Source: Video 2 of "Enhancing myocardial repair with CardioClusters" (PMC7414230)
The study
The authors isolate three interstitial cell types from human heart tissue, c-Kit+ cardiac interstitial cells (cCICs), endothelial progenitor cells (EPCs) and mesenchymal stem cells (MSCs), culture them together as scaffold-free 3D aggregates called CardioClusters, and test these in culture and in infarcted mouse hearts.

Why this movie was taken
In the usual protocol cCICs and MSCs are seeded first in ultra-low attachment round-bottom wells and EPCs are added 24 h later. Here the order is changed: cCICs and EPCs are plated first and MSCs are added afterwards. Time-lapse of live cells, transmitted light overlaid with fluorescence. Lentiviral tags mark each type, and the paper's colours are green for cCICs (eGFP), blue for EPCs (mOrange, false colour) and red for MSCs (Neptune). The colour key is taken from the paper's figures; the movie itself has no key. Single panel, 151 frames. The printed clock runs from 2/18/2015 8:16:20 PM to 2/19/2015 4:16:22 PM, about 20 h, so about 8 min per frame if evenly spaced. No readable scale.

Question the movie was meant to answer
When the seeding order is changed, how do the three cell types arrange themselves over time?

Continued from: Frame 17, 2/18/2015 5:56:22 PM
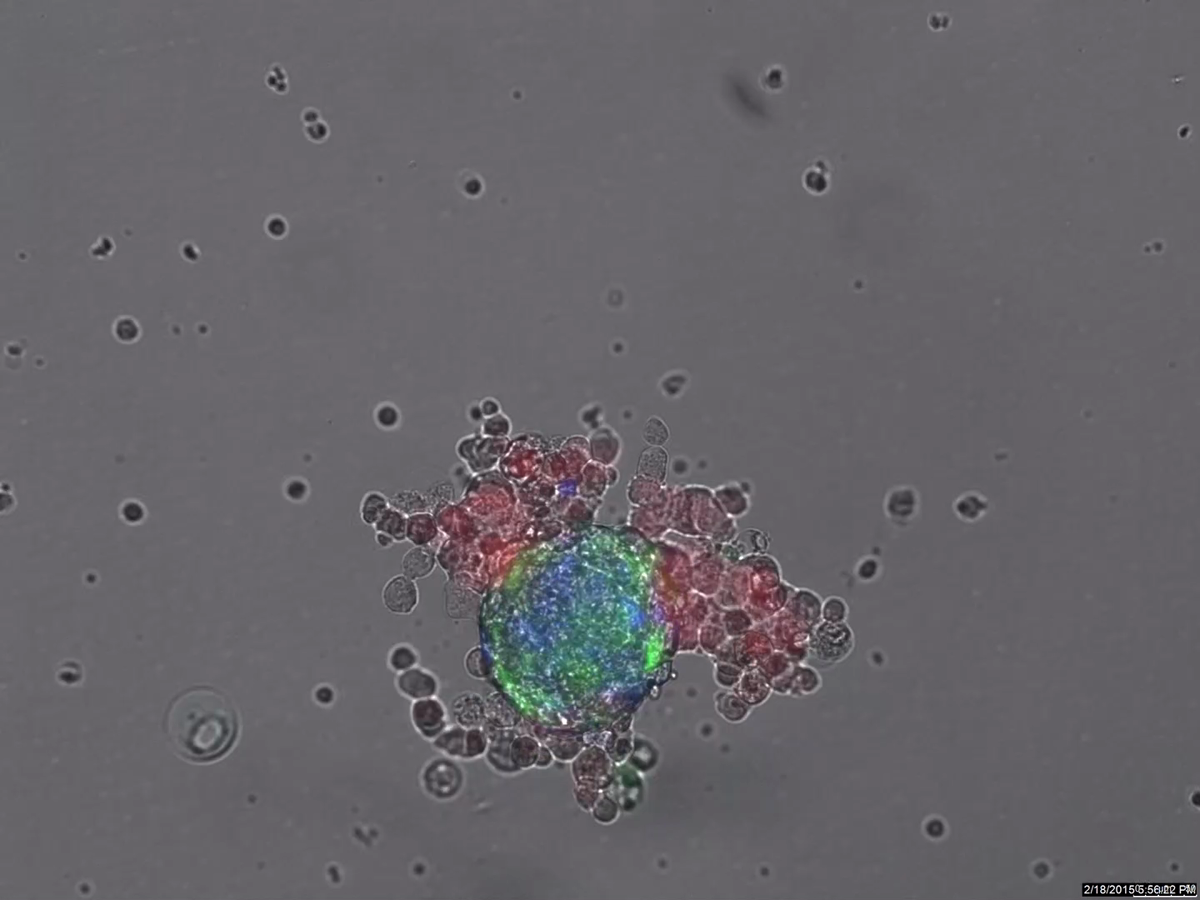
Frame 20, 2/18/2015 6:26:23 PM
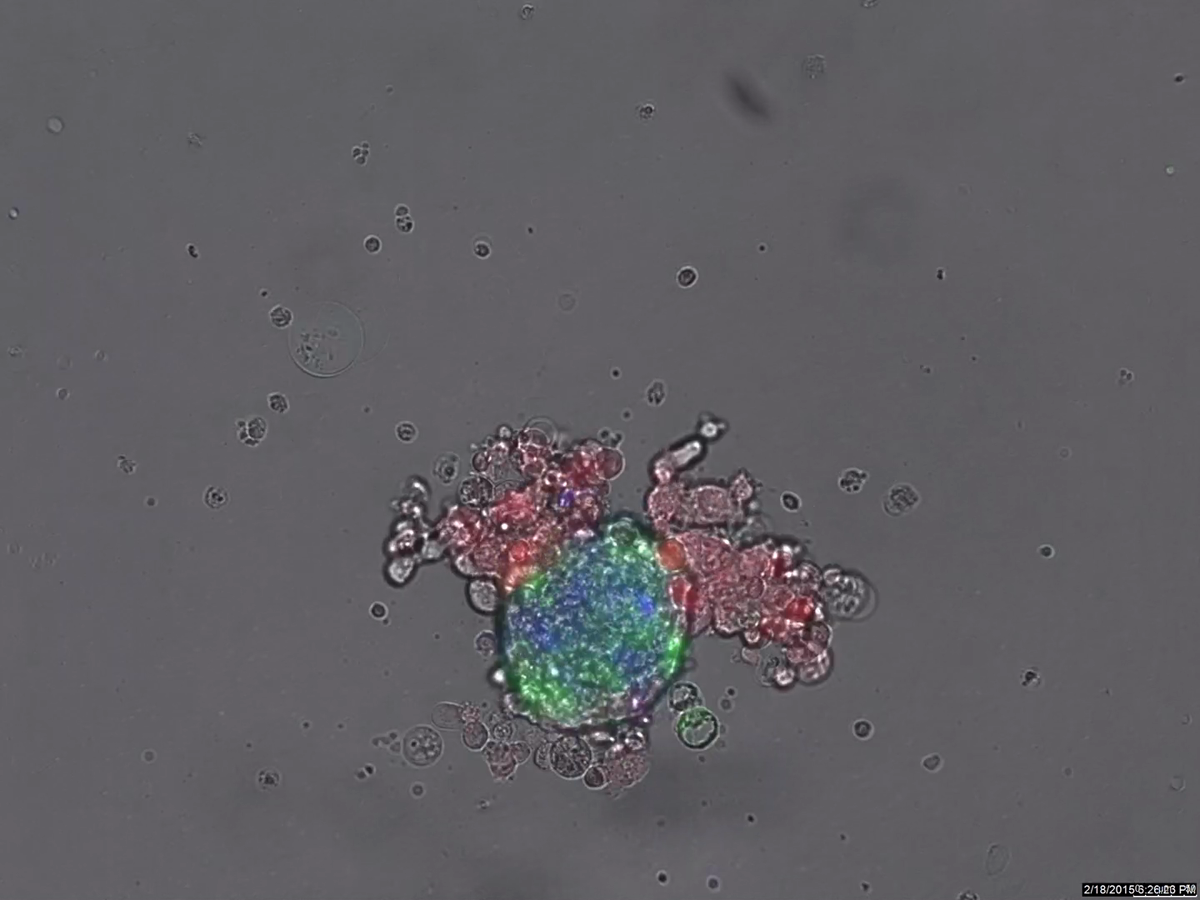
The MSCs are consolidating into lobes attached to the aggregate, while weaker connections still fail. The single-file arc turns with the aggregate for the first 10 minutes but its outer end comes no closer to the rim, so there is no sign that tension is reeling it in. It then breaks into loosely touching, partly granular cells by 20 to 30 minutes. In the larger Neptune-positive group, outlines merge early and bright cells press along the aggregate's edge. That suggests broader adhesion, although a focus change after the first 10 minutes exaggerates the altered rims. The group's outer granular body comes no closer to the aggregate's centre, so local packing has not yet pulled the whole lobe inward.

The stray eGFP pair separates from the lower clump, so my earlier "possibly captured" was premature. Its larger cell shows a clear interior and peripheral eGFP, perhaps vacuolation under stress. cCICs and EPCs stay intermixed; an orange-looking cell at the MSC boundary probably reflects signal overlap, not entry.

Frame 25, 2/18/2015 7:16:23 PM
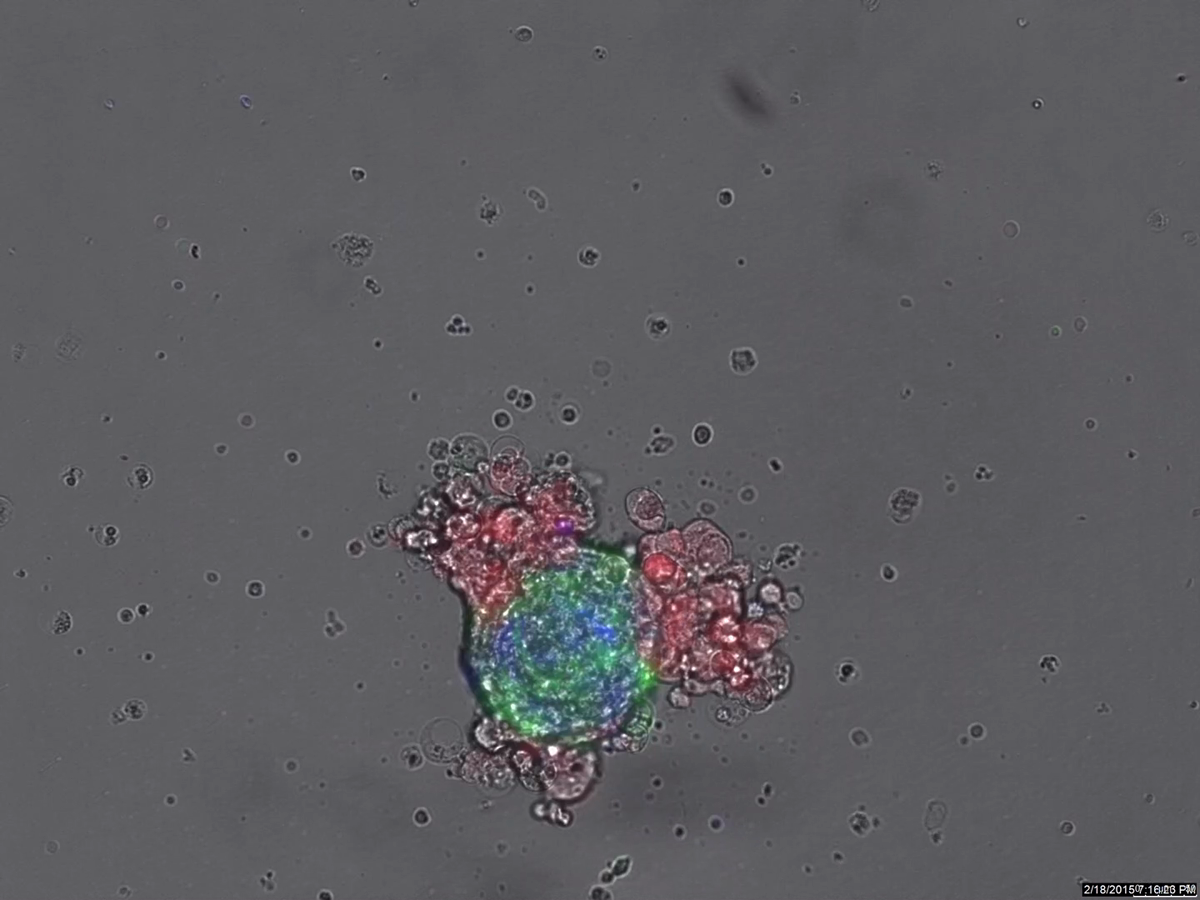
The MSC lobes are now shortening toward the aggregate, the first sign of compaction across a whole lobe rather than within local patches. The outer granular body, which had kept its distance, ends roughly 15% closer to the aggregate's centre, mostly after the first 30 minutes. On the opposite lobe the projecting chain of cells also draws in. Contractile cortices pulling through cadherin contacts would explain both, though slight tilting could contribute. The elongated cell standing between the lobes instead shortens, rounds up and detaches as its thin stalk fails.

The loose arc below gathers into a clump on the lower rim within about 30 minutes. The stray eGFP-positive cell reaches the aggregate and flattens into a crescent there, so a probable cCIC has likely attached.

The aggregate becomes rounder, with a faint concentric texture suggesting circumferentially aligned surface cells. The two founder types remain mixed, and a Neptune-bright cell just outside the rim, perhaps the earlier orange-looking one, supports overlap over entry.

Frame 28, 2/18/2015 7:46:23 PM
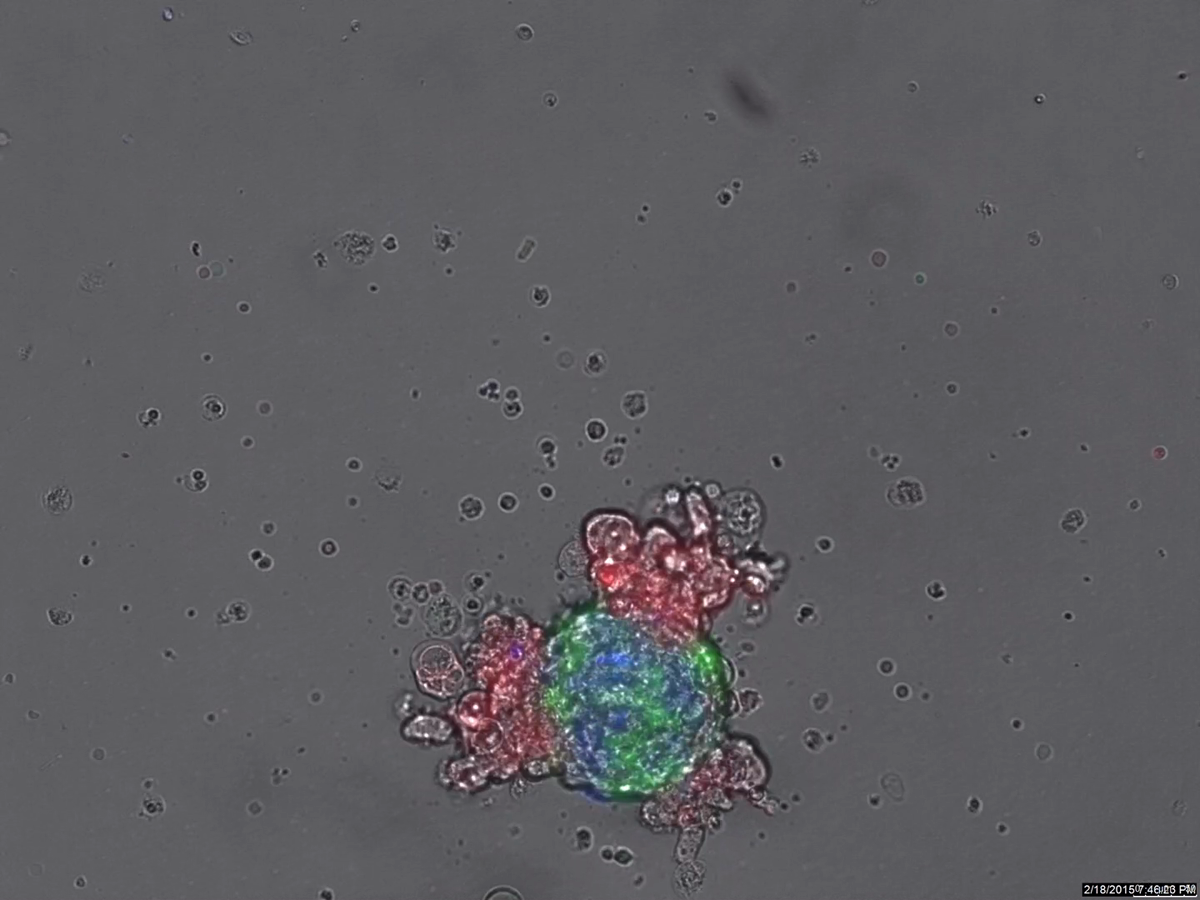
The MSC-coated aggregate turns counterclockwise as one unit, by roughly 50 to 70 degrees, while drifting nearly half an aggregate diameter. The turn continues across the half hour, carrying the Neptune-positive lobes, rim eGFP patch and mOrange-bearing cell through broadly similar angles, so the main MSC-aggregate junctions hold. Flow or uneven pulling could drive it.

Within the lobes, MSCs consolidate: many round outlines give way to continuous Neptune-positive tissue, most clearly in the leading lobe, consistent with expanding cadherin contacts under cortical tension. Its outer end becomes knobbly, with blunt, elongated projections, perhaps stretched cells or large blebs. Swollen and ragged cells at the trailing lobe's edge separate, suggesting that poorly adherent or damaged cells are shed. The cell that had detached between the lobes again lies against MSC tissue, now pale.

The attached eGFP crescent fades, leaving a thin outline, so the probable cCIC may have lysed or rotated from view; attachment did not establish incorporation. Founders remain mixed, with MSCs outside.

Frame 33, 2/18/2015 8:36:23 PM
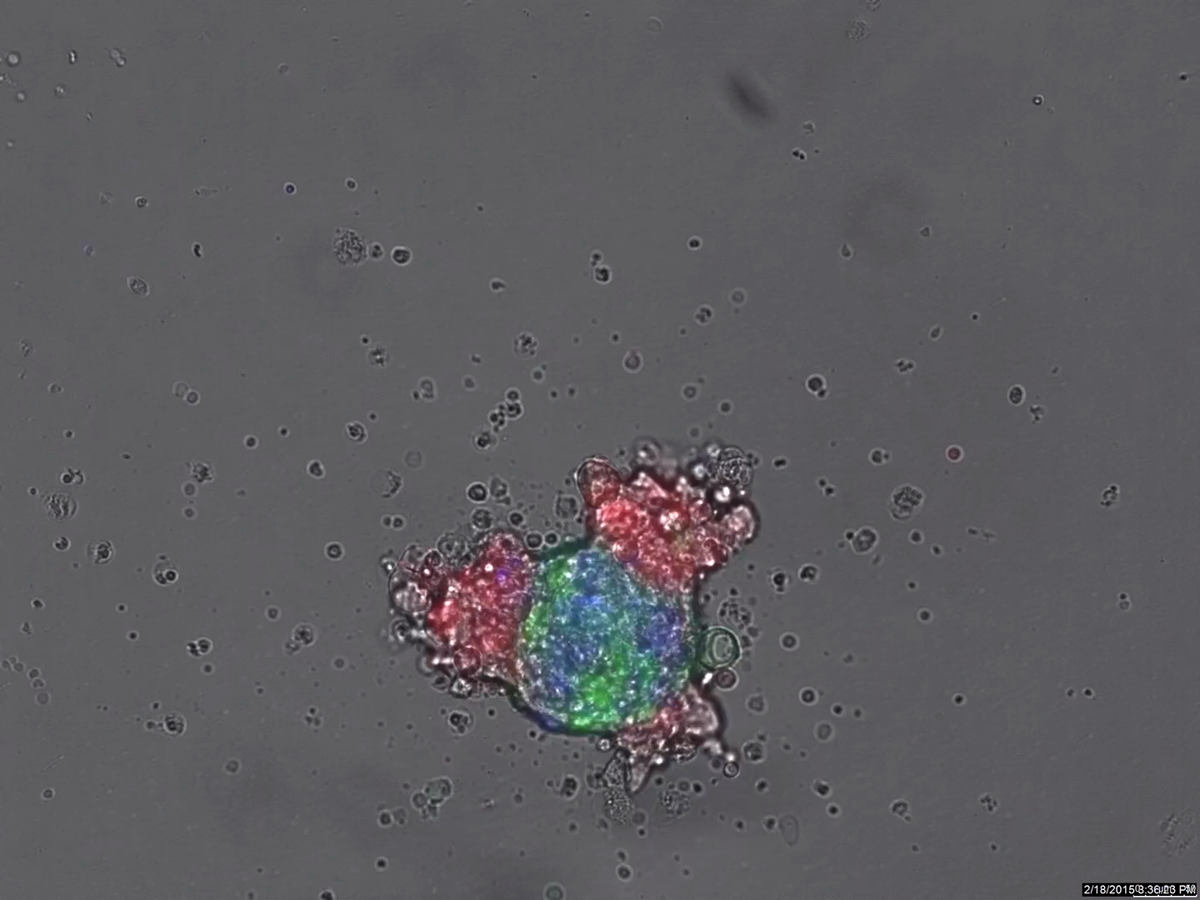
The MSC lobes are rounding into compact tissue and becoming more firmly joined to the aggregate. Over 50 minutes, the blunt projections on the two larger lobes shorten, most swollen outer cells are drawn in or lost, and Neptune-positive tissue becomes more continuous. Strengthening cadherin contacts and cortical contraction would do this. The aggregate responds: by the last 20 minutes its free side between the upper and lower lobes has straightened into a taut edge and the face against the upper lobe has flattened, so tension probably now spans MSC-founder junctions, although slight tilting could contribute. The large rotation has largely stopped.

The founder surface is also losing material. The bright eGFP patch beside the upper lobe bulges outward within 10 minutes, stands outside the rim by 20, dims by 30 and is then gone, suggesting extrusion or lysis of one or more cCICs. Nearby, the swollen, thin eGFP outline persists, making rotation from view a poor explanation for its earlier fading. cCICs and EPCs remain intermixed, and MSCs stay outside.

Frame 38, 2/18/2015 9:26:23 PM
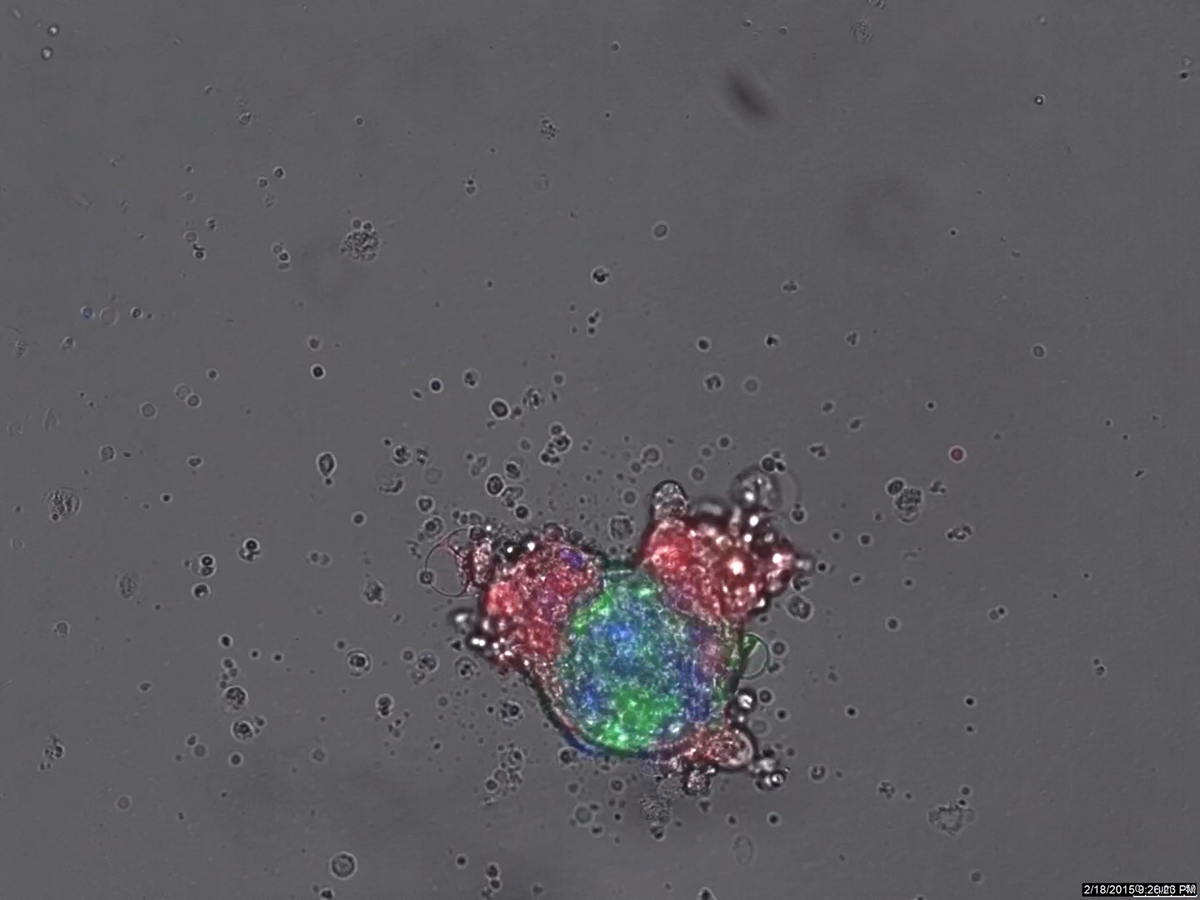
The MSC lobes are broadening their footholds and may be starting to spread over the founder aggregate. The lobe joints become more sloped as tissue tapers along the rim. In the last 20 minutes, a faint, rounded Neptune patch also appears just inside the aggregate's free side, below the upper lobe and not clearly joined to it. It could be one or a few MSCs lying over or against the founders, brought there by spreading or by the slight clockwise turn, and it does not show entry. If MSCs are spreading, MSC-founder adhesion would be approaching MSC-MSC cohesion in strength.

The lobes still hold as separate, compact masses, and the upper one sits closer to the aggregate's centre. Its outer chain of cells extends by 30 minutes, then shortens, while large, clear bubbles balloon from outer cells on both upper lobes, probably membrane blisters on injured cells. The swollen eGFP outline folds to a crescent at the rim, consistent with the membrane of a dying cCIC. Founders remain mixed and the aggregate keeps its size.

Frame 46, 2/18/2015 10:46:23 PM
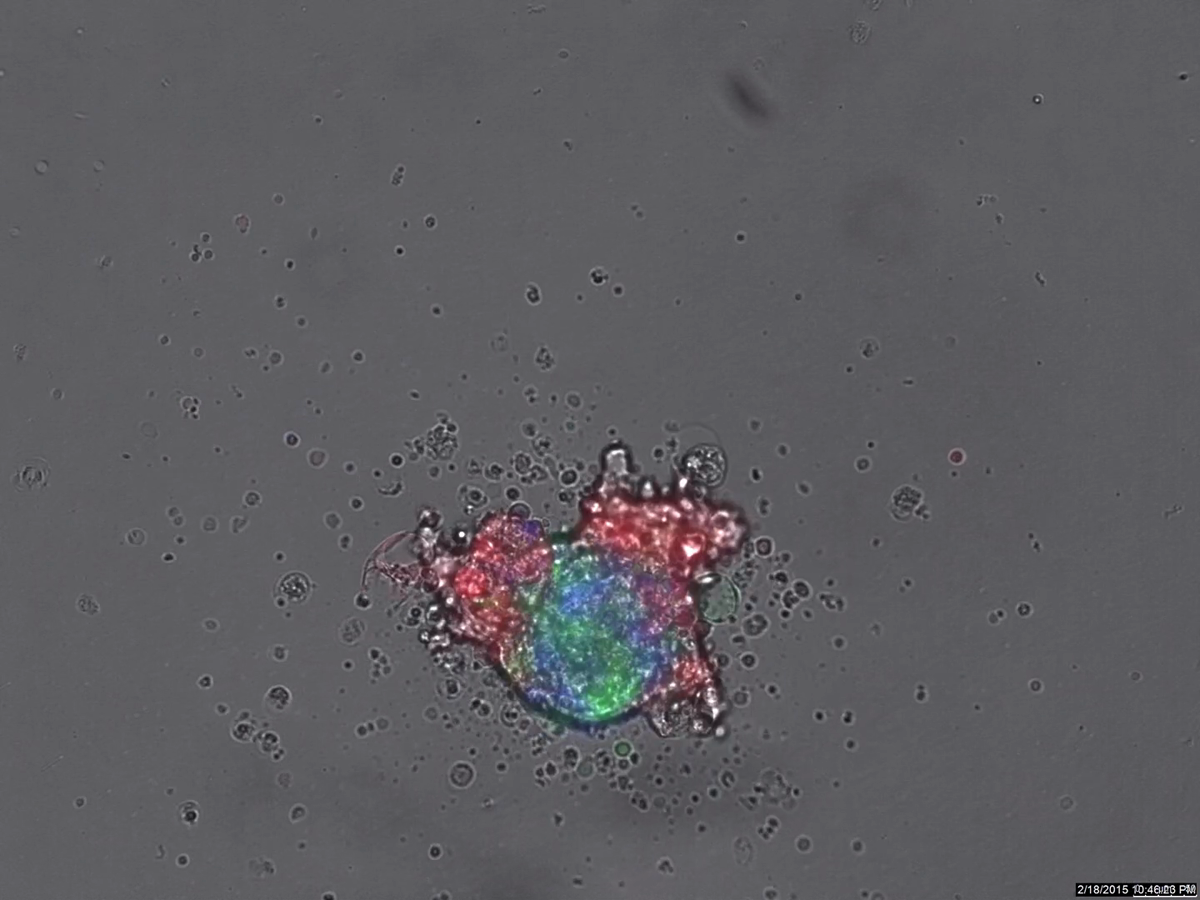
The MSC lobes are broadening over the founder aggregate instead of staying perched on it. The upper lobe opposite the mOrange-bearing one changes from a pointed mass, sharpest about 40 minutes in, to a wider, lower cap. The lowest lobe becomes a Neptune-rich wedge along the free side, narrowing the gap between them. The Neptune patch inside the free side sharpens into a rounded, cell-sized spot by 40 minutes, then merges into a broader band. It persists as the assembly rocks about 20 degrees clockwise in 10 minutes and then back, and it moves with the founders. That favours attached MSC tissue over a passing viewing effect, although it could overlie founders rather than lie among them. Growing MSC-founder adhesion and contractile tension would probably flatten the lobes this way.

Injury continues outside. A faintly Neptune-positive blister on the mOrange-bearing lobe swells into a granule-filled sphere, then looks torn or folded in the last 10 minutes. The eGFP outline is round again within 10 minutes, so it is probably a swollen membrane remnant that folds and refills. Founders remain intermixed.

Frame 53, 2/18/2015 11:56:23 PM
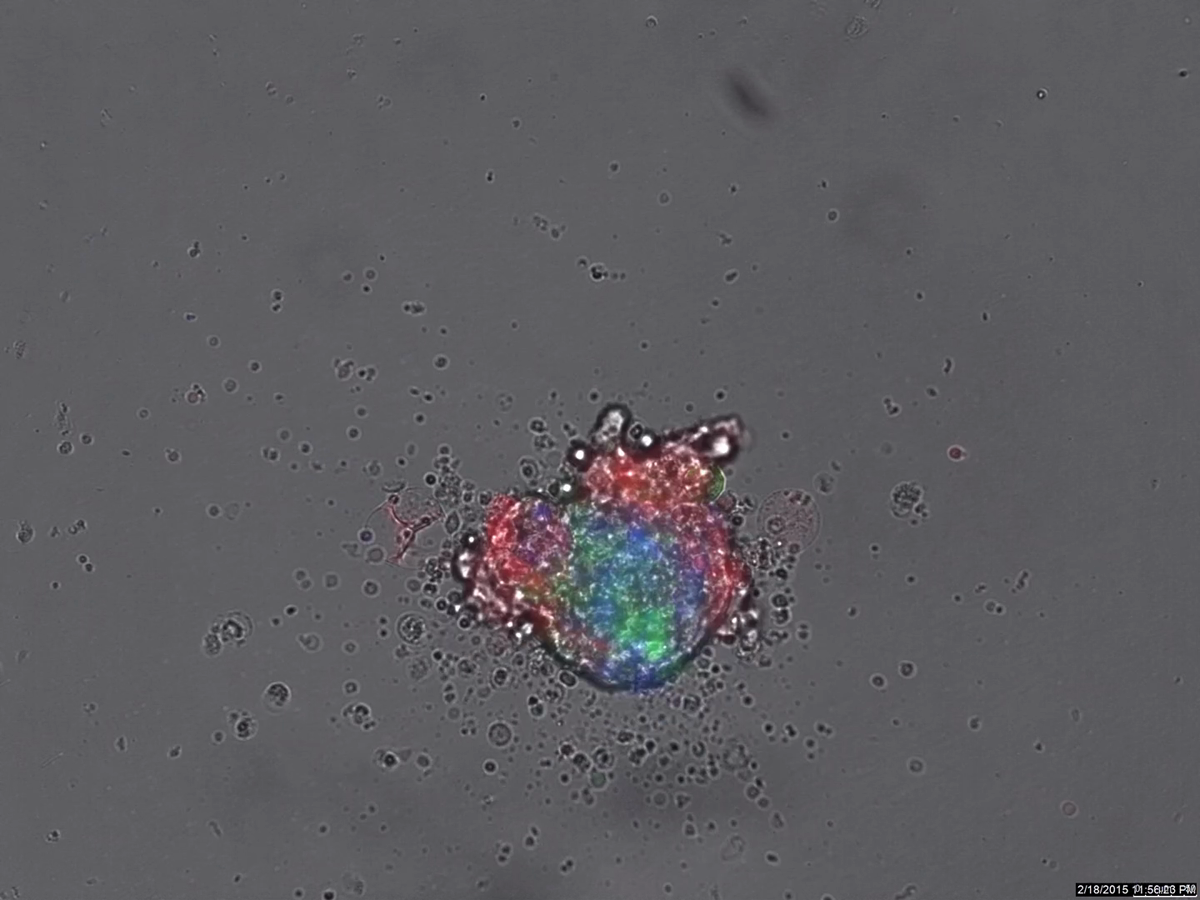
The lowest MSC lobe is being absorbed into a coat over the founder aggregate. Its pointed wedge persists for the first 30 minutes, then shortens and curves along the rim over the next 20, and by the end Neptune signal runs as a nearly continuous crescent to the upper lobe. The straight side between them becomes convex, so MSC-founder adhesion and tension probably let MSCs spread and round the surface. The assembly turns about 20 degrees clockwise in the first 20 minutes, then nearly 40 degrees counterclockwise over the next 50, so viewing angle may contribute, but the crescent survives the turn.

Merging is uneven. The upper lobe stays distinct and, late on, puts out a blunt projection, while the mOrange-bearing lobe broadens along its side. Both lobes shed faint Neptune-positive ghosts: the torn blister separates as branched strands inside a thin sphere, probably dead membrane remnants. The eGFP outline shrinks and tucks beneath the upper lobe. Founders remain mixed and partly uncovered, with no clear MSC entry.

